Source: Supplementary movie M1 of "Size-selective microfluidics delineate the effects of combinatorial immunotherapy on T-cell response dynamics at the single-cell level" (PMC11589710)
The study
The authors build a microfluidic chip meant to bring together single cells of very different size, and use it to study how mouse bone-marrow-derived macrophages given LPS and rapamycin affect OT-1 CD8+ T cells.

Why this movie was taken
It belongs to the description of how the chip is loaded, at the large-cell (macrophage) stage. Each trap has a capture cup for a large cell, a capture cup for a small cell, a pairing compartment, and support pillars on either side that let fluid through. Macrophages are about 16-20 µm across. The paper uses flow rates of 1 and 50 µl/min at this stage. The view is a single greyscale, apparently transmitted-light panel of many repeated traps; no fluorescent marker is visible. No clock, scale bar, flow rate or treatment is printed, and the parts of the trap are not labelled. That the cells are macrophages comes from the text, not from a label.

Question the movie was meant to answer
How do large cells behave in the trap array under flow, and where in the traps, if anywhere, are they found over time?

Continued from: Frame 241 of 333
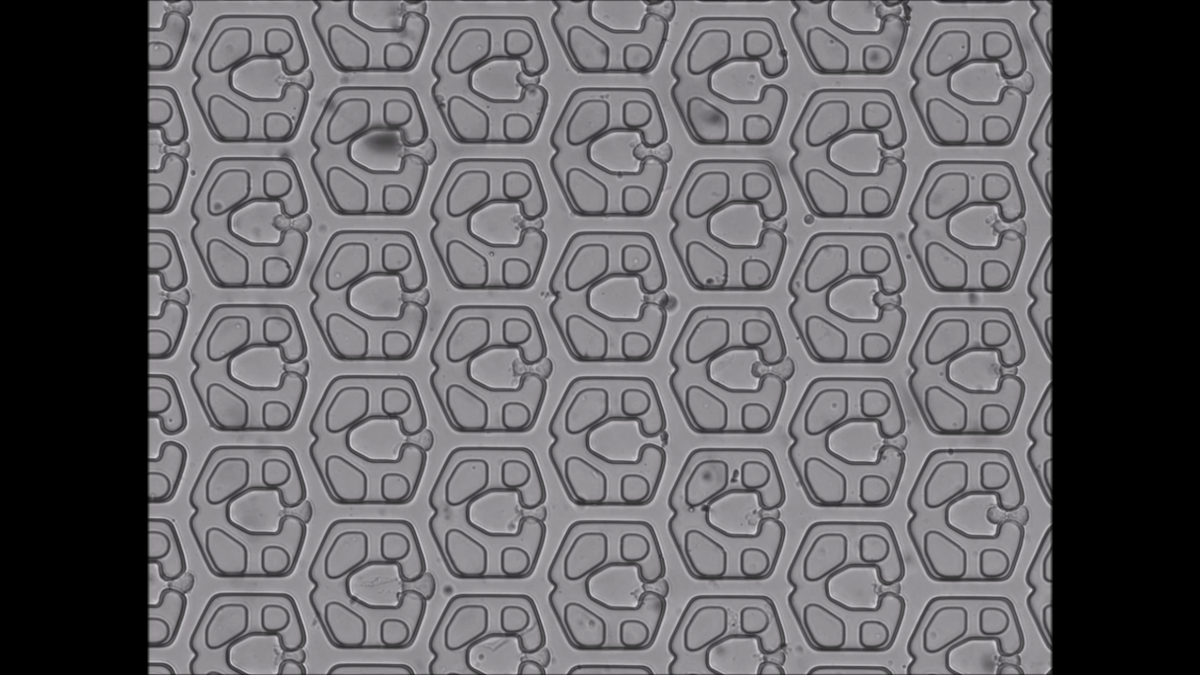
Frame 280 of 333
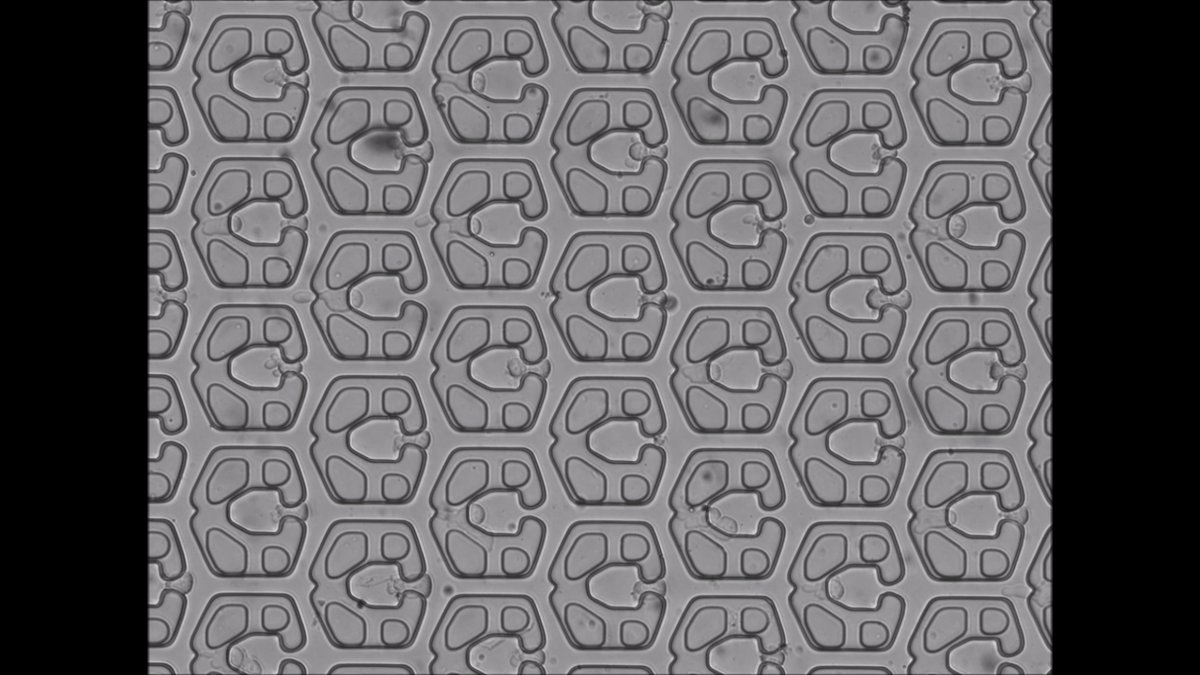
The macrophages are now crossing the lips into the compartments: about a dozen hold cell bodies at frame 280, whereas none clearly did at frame 241. The first appears at frame 259, four cross together by frame 262, and more follow through frame 280, each jumping between successive images after slow deformation at the mouth. This suggests abrupt passage once the widest or stiffest part, probably the nucleus, clears the gap.

The cells do not stop freely inside. Rounded, granular ends rest against the wall opposite the mouth, while pale, flattened extensions continue beyond it toward the notch, some reaching the next channel. The compartment is therefore not sealed, and a shallow passage probably draws cells onward. Two cells do leave: one is at the far wall at frame 259 and gone by frame 262, another at frame 265 and gone by frame 268. Such rapid transit could explain the traps found empty at frame 241.

Three of the four that cross at frame 262 are the inner parts of dumbbells, and the outer body stays in the mouth, so those dumbbells were two cells. New cells also still arrive behind wedged ones. Many cells pass substantially intact, though membrane damage cannot be excluded.

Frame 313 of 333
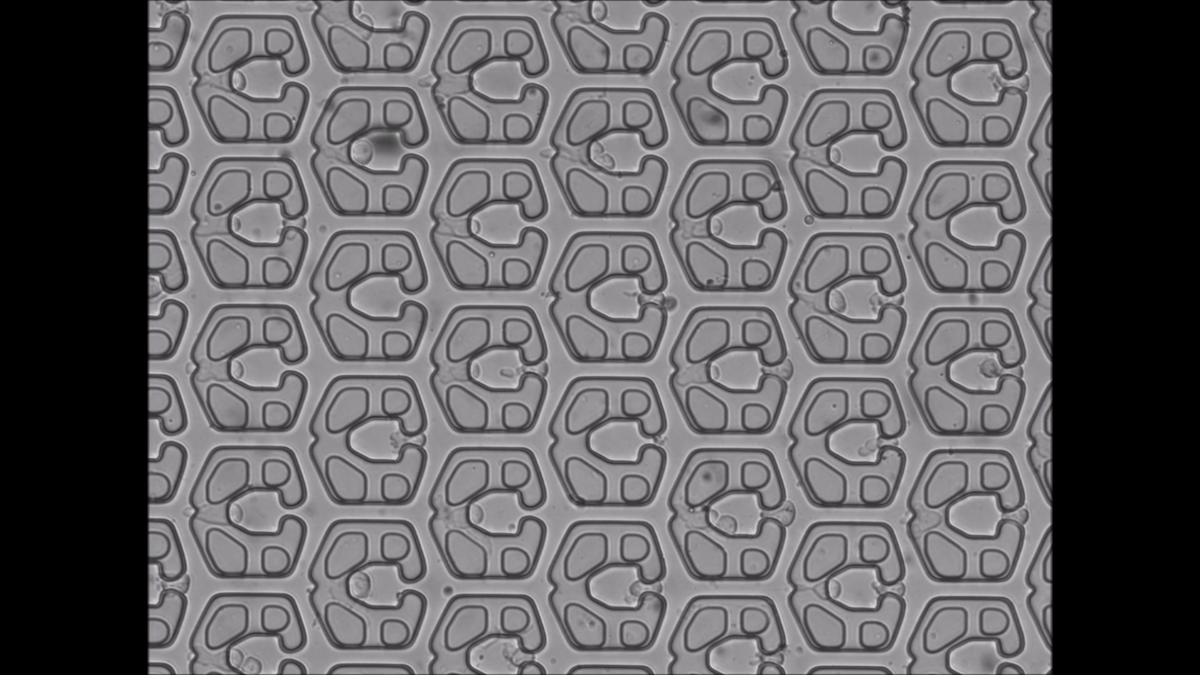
The macrophages keep squeezing through the lips, but the compartments hold some of them only temporarily. Occupied compartments rise from about a dozen to nearly twenty, with crossings scattered through the interval, as expected if cells differ in size and stiffness. Cells are also still arriving: several mouths emptied by a crossing gain a new cell by about frames 286-295.

Another dumbbell divides in the same way: its inner lobe swells slowly through frame 304, then by frame 307 a rounded cell lies against the far wall while another body still occupies the mouth. That favours two cells, though rapid refilling remains possible.

Cells also leave. One against the far wall at frame 280 becomes pale and drawn out by frame 301 and is gone by frame 304; others empty their traps too. The trap emptied at frame 241 shows how fast this can be: a cell appears at its far wall at frame 292, already stretched through the passage, and is gone by frame 298, with no stop at the mouth seen. In two more, the rounded end has slipped out of the compartment, leaving pale material in the shallow passage. The far wall thus acts as a second constriction. Cytoplasm probably flattens through first while the nucleus, possibly in the rounded end, lags. Continued strong flow would therefore both load cells and lose them. Several ragged cells still resist at their mouths.

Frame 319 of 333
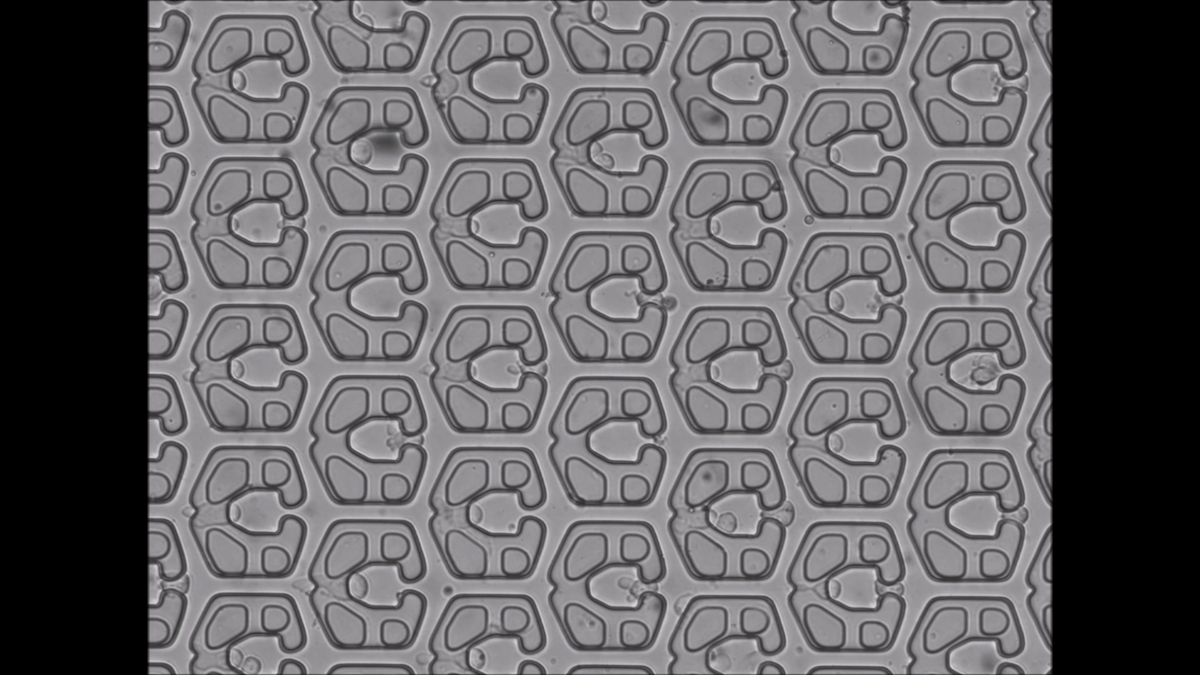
The macrophages are now crossing the whole trap, and one shows the exit route almost directly. Its rounded end had already left the compartment. By frame 316 its pale body rounds up in the shallow passage at the notch and sends a long, thin process into the channel beyond; by frame 319 it is gone. The notch thus acts as a third constriction, and it supports complete escape as the explanation for some emptied traps. In a second trap, pale material has gathered into a body at the notch with a small part outside.

Meanwhile four more cells leave their mouths inward. One passes from a granular lobe at the lips to the far wall within three frames, leaving the mouth empty, and two others end there too. The fourth is still mid-compartment, ragged and granular, perhaps blebbed or damaged.

One cell already at the far wall flattens and extends through the passage, suggesting that cytoplasm flows first while the nucleus probably lags. Other cells still resist at the lips, probably because they are larger or stiffer.

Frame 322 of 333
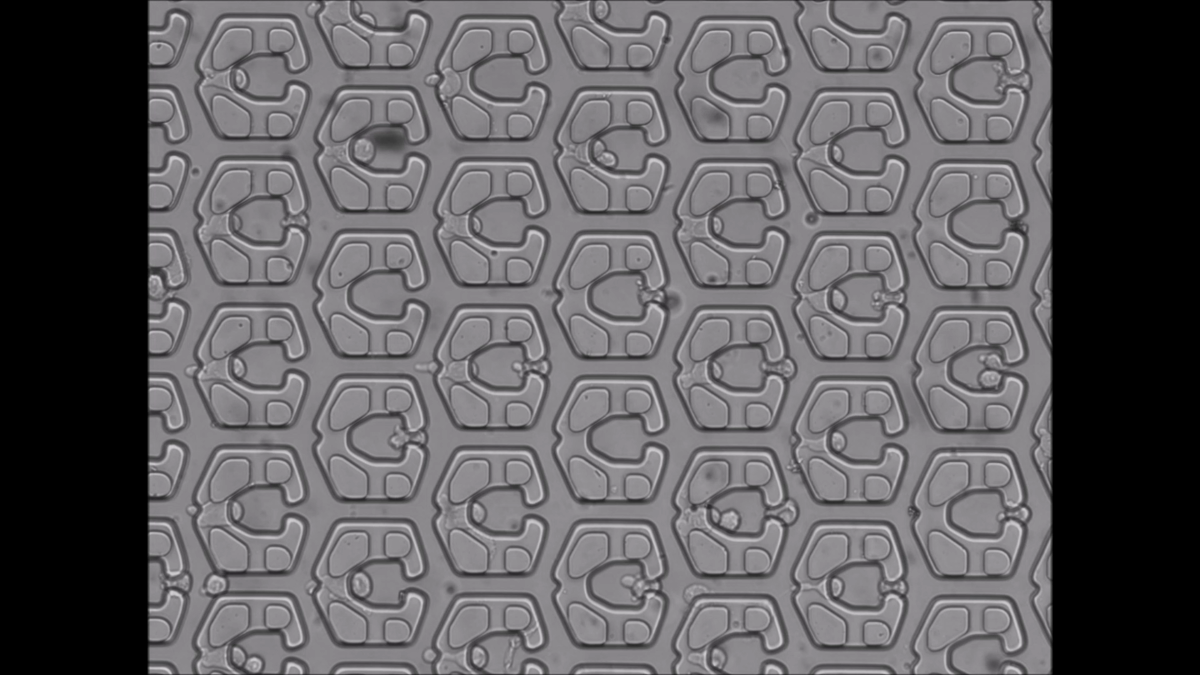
The seated macrophages mostly hold their positions at the lips and far walls, with no clear new body-sized crossing. The pale parts continuing into the shallow passages also persist, so the second constriction can hold a partly passed cell, at least briefly.

Flow still moves loose material. A compact, rounded body appears in a channel, just outside an occupied mouth at the array's exit side. It may be a cell that escaped a trap upstream and recovered its shape under cortical tension, or a late arrival, since its path was not seen. The mouth that never held a cell loses its granular fragment, and a dark clump now lies across an emptied mouth on the entry side. A drawn-out ribbon lies in a compartment that has contained loose strands since frame 241; it is probably the same shed or foreign material rather than a stretched cell, since that trap's own cell is intact at the far wall.

A focus change sharpens texture everywhere, so the extra granularity is not evidence of blebbing. The field also shifts slightly, so the time since the previous image may not be the usual interval. The ragged cell inside its compartment now resolves into two lobes, perhaps fragments or two cells.

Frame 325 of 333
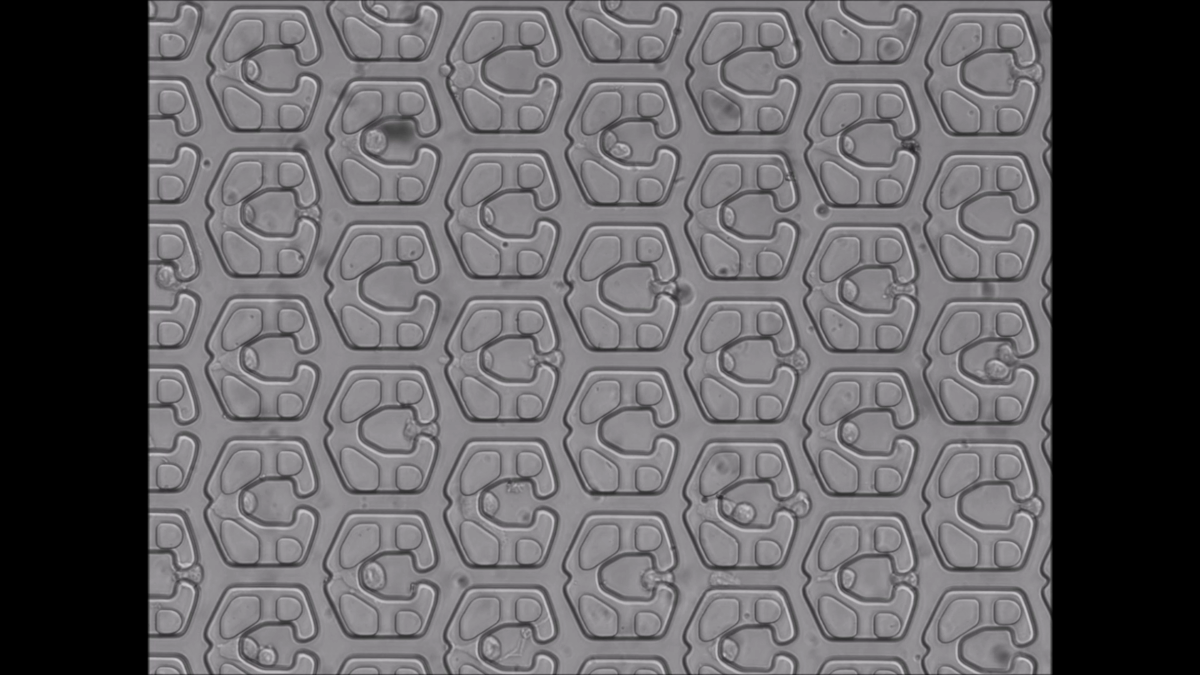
The macrophages are now recoiling together, so the pressure driving them inward has probably dropped. At the far walls, pale extensions shorten or fade in the shallow passages. Two thin processes that reached the next channel pull back toward the notch, while several rounded ends inside the compartments become fuller, as if cytoplasm were returning. At several mouths, the inner lobe shrinks and the outer part rounds up. Focus could soften the pale parts, but not explain this shared retraction.

The whole field also jumps between these two images, so the time elapsed is uncertain and the speed of recoil cannot be read. The shared return toward a sphere still suggests passive recovery rather than active crawling: in other leukocytes, cortical tension draws a viscous cell body back into a sphere [PMC10225623]. It also shows that many stretched cells keep enough cortex to recover, despite their ragged outlines. At some mouths whose first cell has already crossed, material shifts back across the lips to the outside, so each lobe there belongs to the single cell that remains.

Flow probably weakened rather than reversed: a dark clump appears to have passed from one mouth to another farther downstream, and the rounded body in the exit-side channel is gone. No new crossing is clear.

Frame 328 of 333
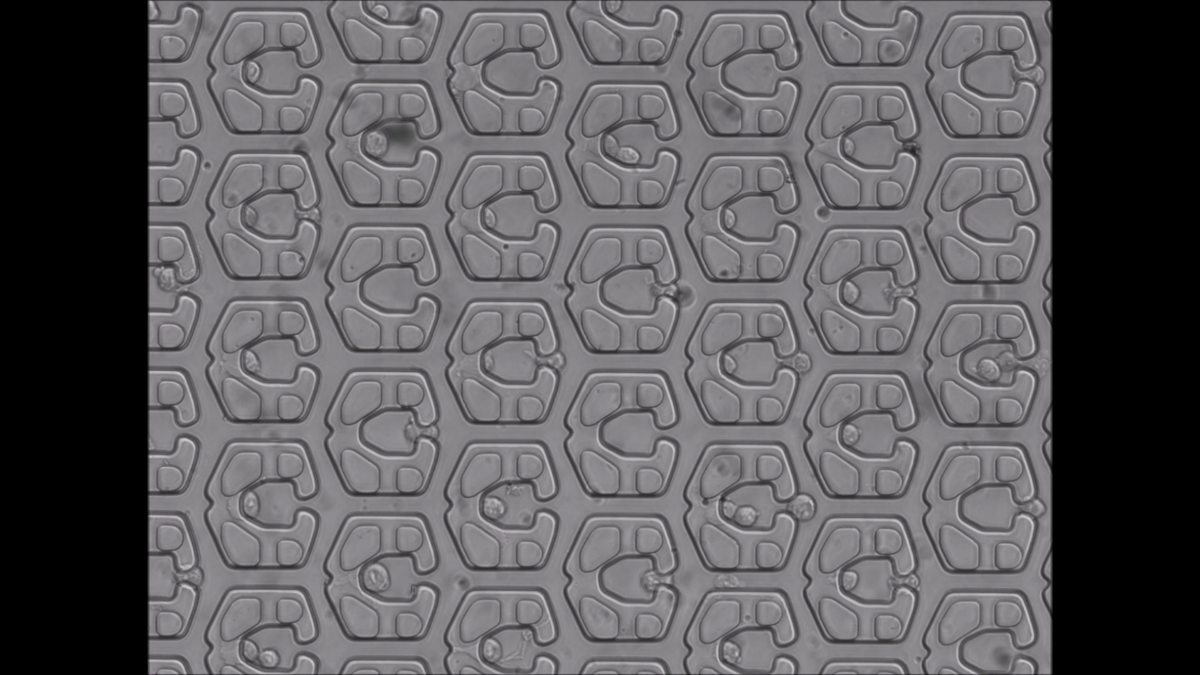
The macrophages continue to recover their shape, which strengthens the case that the driving pressure has dropped. Cells at the far walls draw more of their pale extensions out of the shallow passages. The thin process near one notch has shortened to a stub, and several rounded ends look fuller. At one mouth, an irregular outer lobe becomes a smooth, nearly spherical body. Cortical tension and stored elastic strain probably drive this, so at least those cells still seem to have a working cortex.

The flow is probably very weak now: a pale, ragged body in a channel barely moves, and no new inward crossing is clear. A few bodies inside compartments shift slightly back from the far wall, so a small backflow is possible alongside recoil.

The two-lobed ragged cell shifts deeper, yet pale granular material now fans outside its mouth, joined by a neck through the lips. This could be cytoplasm pushed back out or another cell arriving; its path is not visible.

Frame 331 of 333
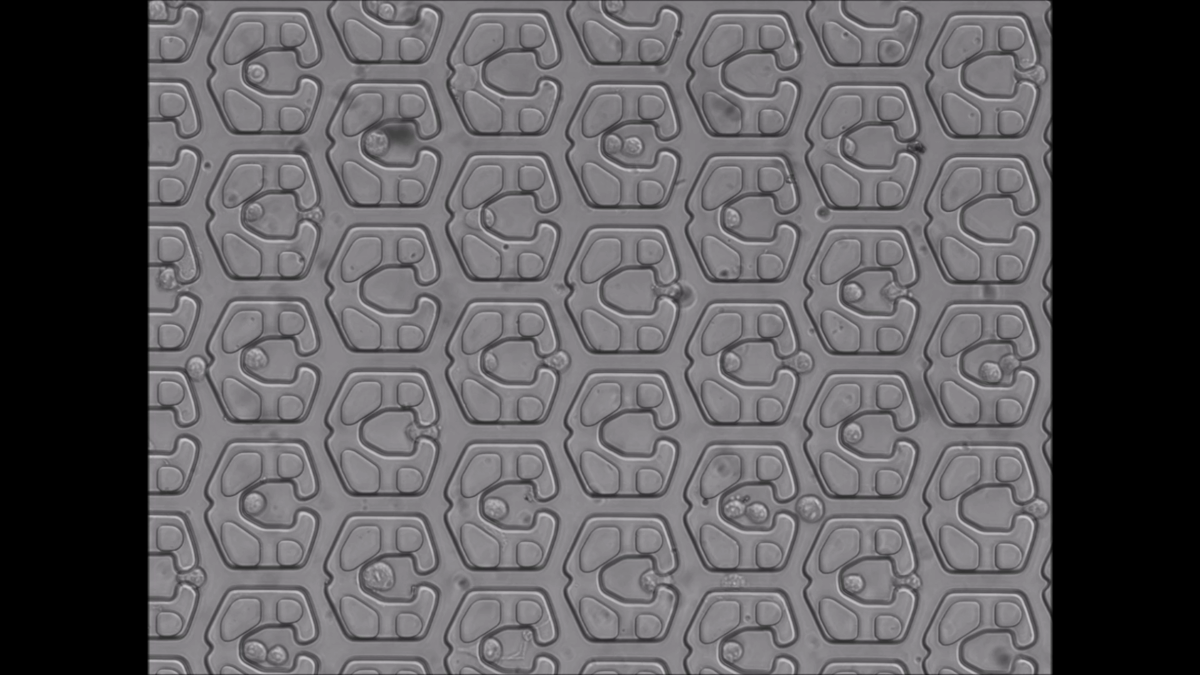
The macrophages finish much of their recoil: with the driving pressure still low, cortical tension rounds up cells that had been drawn thin. Many compartment cells are now nearly spherical, sit slightly clear of the far wall, and have lost their extensions into the shallow passage. A few extensions persist. The large cell at one mouth withdraws its tip from the lips and becomes a free sphere just outside, so it had been held by pressure rather than firm adhesion.

The ragged cell I called two-lobed now separates into two compact bodies, and the granular fan outside its mouth is gone, probably pulled inward. Several other compartments also hold two rounded bodies, so loading is not strictly single. Small vesicle-like beads on one recovering cell could be blebs or shed membrane.

The ragged body in the channel barely moves, but a new round cell appears near another trap's notch, so weak flow probably persists. Recovery of shape does not prove viability.

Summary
Flow carries suspended macrophages to narrow-lipped mouths, where pressure pushes them inward and cortical tension, cytoplasm and probably the nucleus resist. The array starts nearly empty at frame 1. Mouths hold four cells by frame 18, 22 by frame 73 and about 39 of 40 by frame 157, then stay near saturation, apart from one pale body that slips inward near frame 160 and is replaced by frame 181. From frames 211-229 newcomers lodge behind wedged cells, and inner lobes grow through frame 238. Two mouths empty at frame 241, probably because driving pressure rose. Cells then cross abruptly after slow deformation: the first reaches a far wall at frame 259, four cross together by frame 262, about a dozen compartments are occupied by frame 280 and nearly twenty by frame 313. Many cells stop against the far wall while their pale, flattened parts extend through a shallow passage toward the notch. Some leave that way, a few within about six frames (259-268, 292-298) and one almost directly seen at frames 316-319. From frame 325 the stretched cells recoil together, and by frame 331 many sit as near-spheres inside compartments. Pressure had probably fallen, although no rate is shown. The movie has no clock, each image is held for about three frames, and the field jumps at frames 322 and 325, so speeds cannot be read there.

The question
Large cells first stop at the flared mouths, singly until about frame 211, then squeeze through the lips into compartments (frames 259-319), where many remain rounded at frame 331. The movie answers where they are found clearly, but how flow controls this only partly. Loading is incomplete and not strictly single: at frame 331 about two-thirds of the compartments in view hold a cell, about a dozen mouths still do, and four compartments hold two bodies. Retention also depends on conditions, because cells can leave through the far passage (frames 259-319). A low-flow capture step followed by a high-flow transfer step fits these events, but without printed rates that remains an inference. Viability is not tested.

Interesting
Stretched cells round up together over the last images (325-331). Cortical tension acting on a viscous cell body probably drives this, as known for other leukocytes [PMC10225623], with moderate confidence because the pressure drop is inferred, focus changed and the elapsed time is unknown. Logged pressure and time, with and without actin or myosin inhibitors, would test it.

Cells cross at very different times under a shared flow, and rounded ends lag behind flattened parts. Cell size, nuclear stiffness or local pressure could explain this; I am fairly sure of the variation, but not its cause. Nuclear and actin dyes, with cell size and crossing time measured individually, could separate these. Comparing LPS- and rapamycin-treated cells would show whether treatment matters.

A second cell often lodges behind a wedged one (frames 211-229), and in at least three such traps the inner cell later crosses while the outer stays. I am fairly sure these are two cells. The granular fringes and beads (frames 238-331) are less clear: they could be blebs or fragments, and damage could alter later T-cell responses. My confidence there is low. Membrane and nuclear dyes, a membrane-impermeant viability dye, and cytokine measurements against unsqueezed controls would distinguish these.

